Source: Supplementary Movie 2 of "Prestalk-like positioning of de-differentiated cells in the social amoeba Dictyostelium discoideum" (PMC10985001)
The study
The authors dissociate slug-stage Dictyostelium cells (AX4 background), feed some of them bacteria again for 3 or 5 h (refed, RF), mix them with cells that were not refed (NF), and follow the mixture by live imaging as it develops again without nutrients.

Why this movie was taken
It films aggregate formation in the RF3+NF condition (RF cells refed for 3 h); a companion movie shows the NF+NF control. RF cells carry two markers of their original cell type: pspA-GFP (prespore, green) and ecmAO-RFP (prestalk, magenta). NF cells carry no marker and show only in bright-field (grey). The usual mix is RF:NF = 15:85, on a glass-bottomed dish under a thin agar sheet. Single panel, confocal fluorescence merged with bright-field. One image every 12 s; the printed clock runs from 00:00 to 00:46, which fits h:min. Time from plating to the first frame is not stated. Scale bar 50 µm.

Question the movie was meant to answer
Where are the marked cells within the aggregate, and does their arrangement change over time?

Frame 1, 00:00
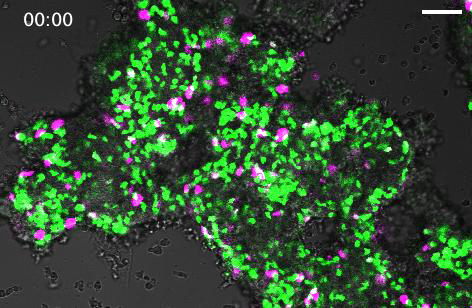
Starving Dictyostelium amoebae relay pulses of cAMP, crawl toward them and adhere into multicellular aggregates, which normally become slugs with prestalk cells mostly at the front and prespore cells behind. Here that programme is being rerun: slug cells were dissociated, and the fed minority had 3 h with bacteria. In other work refeeding dissociated cells reverses development, with adhesion, signalling and chemotaxis genes among those switched off late, while on bacteria many aggregation genes are first re-induced [PMC7190356]; how much aggregation machinery a 3 h refed cell has lost is therefore uncertain. The mixture tests whether cells with different recent nutrition sort apart. pspA-GFP and ecmAO-RFP mark the refed cells' former fates; because fluorescent protein can outlast promoter activity, the signal need not mean that a cell is still prespore or prestalk.

At this point the cells have already gathered into a broad, lobed mass. Single unmarked amoebae lie around it, and a broad unmarked sheet joins the right lobe to a neighbouring aggregate. Refed cells are spread through most of the mass, singly and in clumps, but the mixture is already patchy: the middle of the left lobe, the area near the central notch and parts of the right lobe hold few of them. Ex-prespore cells far outnumber ex-prestalk cells, as expected from slug proportions, and the two are intermingled. A thin file of ex-prespore cells follows the right margin, but no lobe has a dense rim. The patches could be early like-with-like adhesion or simply incomplete mixing.

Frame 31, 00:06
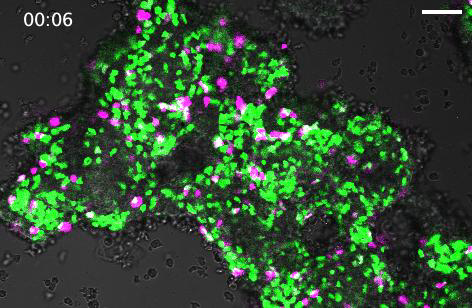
The aggregate is holding together while its cells shuffle inside it, so the mixture is actively motile rather than a static heap. Its lobed outline barely changes, but individual ex-prestalk cells round up, stretch between neighbours and shift in different directions at only about 1.5 µm/min, so a typical one ends about 5 µm, less than its own length, from where it was 5 min earlier. That is slower than free chemotaxing amoebae usually crawl, probably because contacts with neighbours hold them back and no common direction guides them. Some ex-prestalk cells draw out into short end-to-end rows.

The refed clumps persist despite this movement, and one group of ex-prespore cells near the lower right has tightened from a loose streak into a compact knot. That slightly favours refed cells sticking to one another over incomplete mixing alone, although the large central clump has loosened a little. Unmarked cells still fringe the margin, and the two former fates remain intermingled. Where both markers coincide, cells could carry both or simply overlap in depth.

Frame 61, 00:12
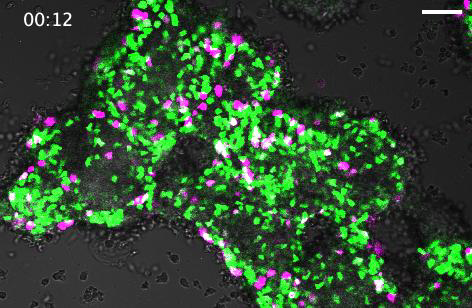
Refed cells are repeatedly making and breaking contacts, so many of their small groups turn over rather than growing steadily. Near the centre, ex-prestalk cells link into a longer end-to-end chain by about 00:08, then separate into individual cells by 00:12, while a neighbouring cluster lines up as an elongated stack. Such chains resemble the head-to-tail contacts of streaming amoebae, but their short life suggests weak adhesion or shifting guidance cues rather than a stable stream.

The lower-right ex-prespore knot stretches and loosens slightly but stays together, and other clumps, notably in the left lobe, also persist. Larger refed groups therefore hold better than the chains do.

Marked cells along the upper-right lobe have shifted inward by roughly 10 µm, leaving the unmarked fringe outside them, perhaps as the aggregate compacts. Patches poor in marked cells persist in the left lobe and centre, and another is opening in the middle of the upper lobe while ex-prespore cells come into sharper view along its left flank. These could be local unfed-cell domains, though cells moving into or out of the focal plane contribute. No aggregate-wide sorting is evident yet.

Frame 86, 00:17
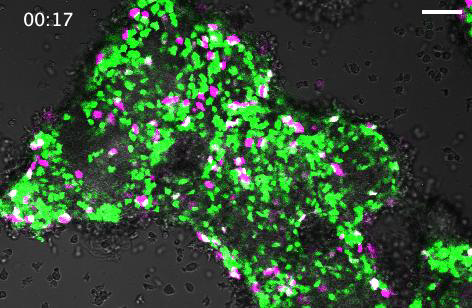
Refed cells are gathering into denser local groups while the mixture keeps moving, which looks like the start of patchy sorting. Along the outer left flank of the upper lobe, scattered ex-prespore cells have closed into a broad clump, partly by sideways packing and partly as cells that were a blur outside the focal plane come into it. The left-lobe and separate right-hand groups look more compact. The lower-right knot stays dense throughout, so cohesion can last longer than the individual contacts around it. Like-with-like adhesion could do this, as could periodic chemotactic pulses drawing cells together.

The domains poor in marked cells in the left lobe, the upper lobe, the centre and beside the knot persist, with refed cells bordering them. Their stability makes random mixing less likely, and unfed cells probably fill them, though this optical section cannot exclude depth differences. Ex-prestalk cells still pair and separate, but one central end-to-end group lasts throughout. They remain among ex-prespore cells, so no separation by former fate is evident. The marked edge of the right lobe has begun to draw inward, by about 5 µm.

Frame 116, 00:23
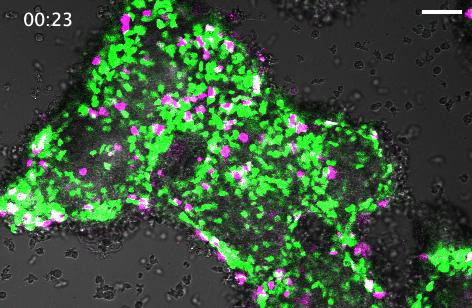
Sorting is becoming coarser: refed cells increasingly border domains that probably hold unfed cells instead of lying scattered through them. In the right-hand lobe, marked cells now trace a fuller rim around a sparsely marked core. The left-lobe, central and lower-right domains persist. A dense band of ex-prespore cells lies between the left and central domains. Some marked cells lengthen parallel to the aggregate edge, and those along the lower left margin close into a continuous streak.

Outside the right lobe, the unmarked sheet that joined it to the neighbouring aggregate has thinned to loose single cells with bare substrate showing between them, while the lobe's marked edge draws in by about 5 µm. The two aggregates are thus separating; the unmarked cells may be joining either one or simply dispersing.

Weaker chemotaxis or different adhesion could leave refed cells displaced as unfed cells cluster. Edge-parallel alignment could also reflect tissue tension; circulating movement is unlikely, because no lobe shows net rotation above about 0.5 µm/min. Unmarked cells still lie outside much of the marked rim, so refed cells are not simply being expelled.

The knot loosens into a strand and the central ex-prestalk row separates, so individual contacts turn over while the larger domains endure. The two former fates remain intermingled.

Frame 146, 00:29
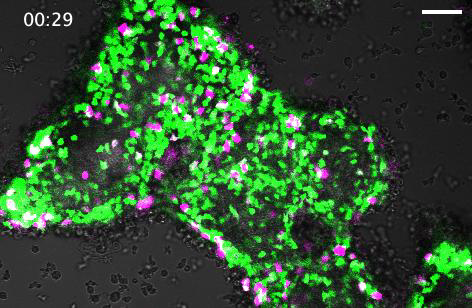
Refed cells are consolidating along the aggregate's flanks, so sorting advances through local regrouping rather than a wholesale exchange of positions. Ex-prespore cells pack more tightly on both sides of the upper lobe, whose middle stays sparse, and the group at the left tip becomes denser. The left-lobe domain and the right lobe's rim around a sparse core both persist, and that rim fills further. Unfed cells probably occupy these interiors, cohering more strongly or responding better to cAMP than refed cells.

The central domain, by contrast, narrows as marked cells encroach from its right side. Beside the lower-right domain, ex-prespore cells stretch along its curved border, then the strand on its far side thins and fades; those cells may have dispersed or left the focal plane. The domain itself is darker and grainier than the bare substrate outside, so it probably holds unmarked cells, many of them out of focus, rather than being an empty gap.

Between the right lobe and the neighbouring aggregate, the unmarked sheet has now opened to bare substrate crossed by a few single amoebae, and the right lobe's edge has drawn in by a further 5-15 µm. Ex-prestalk cells still mix with ex-prespore cells, and unmarked cells still fringe the margin.

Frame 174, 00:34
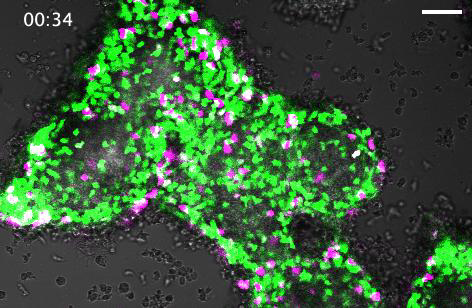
The refed cells are settling into a peripheral arrangement around individual lobes, with the clearest gain in the right lobe. There, ex-prespore cells close up along the outer and lower edge while marked cells in the core thin by about a third. One core ex-prestalk cell gradually blurs and fades in place, so some of this clearing reflects cells leaving the focal plane as well as sideways sorting. The lobe is also retracting: its lower outer edge draws in by roughly 20 µm, toward the rest of the aggregate and away from the neighbouring one. The middle of the upper lobe stays sparse between dense flanks. The left and upper cores look hazy in bright-field, suggesting they are filled with tissue, probably cohesive unfed cells. The area beside the lower-right group stays dark and grainy, so it probably also contains unmarked cells, and its far strand has not re-formed.

The central domain shrinks to a narrow slit as ex-prestalk cells come into view along it and line up toward the notch below. Others gather on the dark area's lower edge, growing from an elongated pair into a small cluster by 00:33. This may be local chemotaxis or adhesion, but ex-prestalk cells elsewhere remain mixed with ex-prespore cells, so sorting by former fate is still not evident.

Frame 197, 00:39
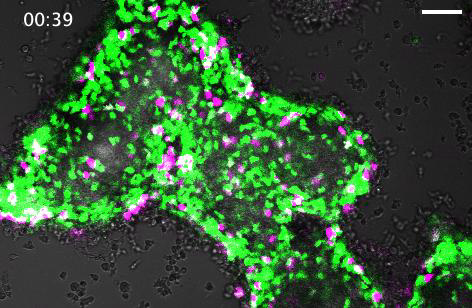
Refed cells are condensing into peripheral bands and clumps, so the rim-and-core arrangement is sharpening in several lobes. Along the right lobe's outer lower edge, scattered ex-prespore cells coalesce by 00:36 into a dense mass that persists and thickens, while the core thins by roughly another quarter. The lobe's marked edge also draws inward by about 5-10 µm, consistent with retraction of the lobe. Ex-prespore cells close ranks along its upper edge, and the lower lobe now shows a sparse centre between marked flanks. Probably the unfed cells cohere or respond to cAMP more strongly and hold the interiors, leaving refed cells to pack together outside.

Beside the dark area, the ex-prestalk cluster elongates upward from 00:38 as ex-prespore cells extend down from the right lobe, nearly rejoining the two sides, so the strand there is re-forming.

Ex-prestalk and double-signal cells also gather at the central slit. Across the aggregate, ex-prestalk cells now tend to lie slightly nearer the outer margin than ex-prespore cells, whereas the two were evenly mixed at the start. The tendency is weak and many exceptions remain, but former fate may be beginning to influence position alongside feeding history.

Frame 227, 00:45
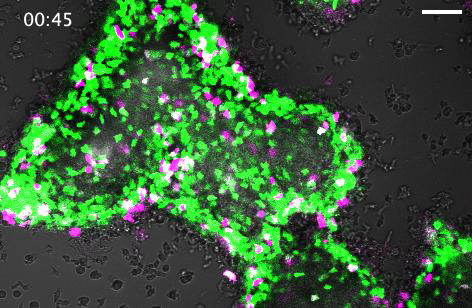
The refed cells now form a nearly continuous shell around the right lobe, the clearest example yet of a refed rim around a sparsely marked core. Its ex-prespore cells join into a band along the outer edge while the core stays sparse without clearing much further, and the marked edge draws inward by roughly 5-15 µm. The shell is thus completed mainly by its rim filling in as the lobe retracts, as expected if cohesive unfed cells, probably responding better to cAMP, hold the centre. The middle of the upper lobe empties further between dense flanks.

Beside the dark area, the ex-prestalk cluster pulls up against the right lobe's lower edge, where ex-prespore cells thicken into an arch. Its link to the strand below stays thin, so the two sides have not fully joined.

Ex-prestalk cells now lie clearly nearer the outer margin on average than ex-prespore cells, and several sit on the outermost side of the rim. Others remain in the left core and central cluster, so former fate biases position without fixing it. Sorting is incomplete: many refed cells remain scattered between lobes, where they have become denser too, and one plane cannot show how far the shell extends in depth.

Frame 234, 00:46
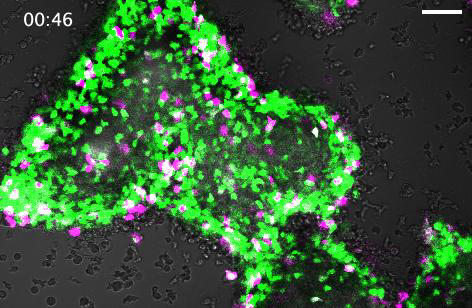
The shell-and-core arrangement holds through this last minute or so, so it outlasts the short-term movements of its cells. Ex-prespore cells keep their nearly continuous band around the right lobe, whose core stays sparse, and the left and upper lobes keep their dense flanks.

Individual refed cells are still motile within this pattern. One double-signal cell on the inner face of the right lobe's rim crawls steadily inward by about 7 µm, at roughly 5 µm/min, parting from the ex-prestalk cell beside it. Refed cells can therefore still enter the core, and sorting is probably a statistical bias from weaker adhesion or cAMP response, not a one-way expulsion. Beside the dark area, the ex-prestalk cluster shortens and shifts slightly back toward the strand below, but the link stays thin.

The movie thus ends with dense refed rims around several sparsely marked lobe cores, from a patchy but largely intermixed start. Many refed cells still fill the tissue between the lobes, so they have not moved to the edge of the aggregate as a whole. Ex-prestalk cells lie nearer the outer margin than ex-prespore cells on average but also occur inside. Whether adhesion, chemotaxis or both drive the pattern cannot be settled here, nor can the unmarked cells in the cores be identified directly.

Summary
Starving Dictyostelium cells signal with cAMP, crawl and adhere to form aggregates. Here, slug cells refed for 3 h share an aggregate with unmarked unfed cells. At 00:00 refed cells are spread through most of a broad, lobed mass, singly and in clumps, with a few sparsely marked patches already present. Until about 00:12 they jostle at about 1.5 µm/min, forming and losing contacts. Ex-prespore groups thicken around the sparse domains from 00:17, pack along the upper lobe's flanks by 00:29, and make dense rims in several lobes by 00:39. The right lobe's shell is nearly continuous by 00:45 and persists to 00:46. Meanwhile the unmarked sheet joining this lobe to its neighbour breaks up (00:23-00:34), and the lobe's marked edge moves inward by roughly 60 µm in all, so the lobe retracts as its rim forms. The rims arise largely by filling in around domains that were already poor in marked cells, helped by cells entering the focal plane. Unfed cells probably fill the cores because they cohere or respond to cAMP better; in other work refeeding eventually switches off adhesion, signalling and chemotaxis genes [PMC7190356]. The movie measures neither.

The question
The marked cells begin patchy but widely intermixed (00:00, 00:12) and end concentrated around individual lobes (00:29, 00:39, 00:46), so their arrangement does change. The movie answers this partly: the rims are clear in the left, upper and right lobes, but marked cells also become denser in the tissue between them, so there is no simple shift to the edge of the whole aggregate. The former fates start evenly mixed; by 00:45 ex-prestalk cells lie nearer the outer margin than ex-prespore cells (median about 25-30 against 35-40 µm), though many stay inside. In the companion NF+NF movie, ex-prespore cells stay spread through the mounds and ex-prestalk cells line their margins. A dense ex-prespore rim around a sparse core is therefore what distinguishes RF3+NF, while the outward bias of ex-prestalk cells is shared. That supports an effect of refeeding, but it is one movie of each, and the control mounds are smaller and more compact. Unfed cells are unmarked, so their place in the cores is inferred, and one optical plane cannot show the full shell.

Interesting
1. Several rim-and-core units form within one connected mass, and the neighbouring aggregate at lower right also has a sparse centre by 00:39. Each core could be a separate signalling or adhesion centre. Marked cells circulate around some NF+NF mounds at 1-4 µm/min, but no lobe here shows comparable sustained rotation, so refed cells may lack the coordinated movement that mixes or sorts a normal mound. The pattern is fairly certain, the cause is not. A cAMP reporter in unfed cells, with adhesion mutants, would test it.

2. Ex-prestalk cells drift toward the outer margin late, and a few lie outside the dense rim along the lower margin by 00:46. Because they also line the margins of NF+NF mounds, this may be a former-fate behaviour that survives 3 h of refeeding rather than a result of it. Confidence is moderate: the bias is small and the cells are few. Tracking both fates in three dimensions and measuring radial position would test it.

3. Unmarked cells remain outside the right lobe where it has retracted, some crawling singly on bare substrate, so some cells fail to join. NF+NF mounds also leave loose unmarked cells behind, so this does not require refeeding. They could be poorly responsive unfed cells or cells with undetectable markers. Their presence is clear, their identity unknown. A constitutive label on each population, plus tracking, would separate these.

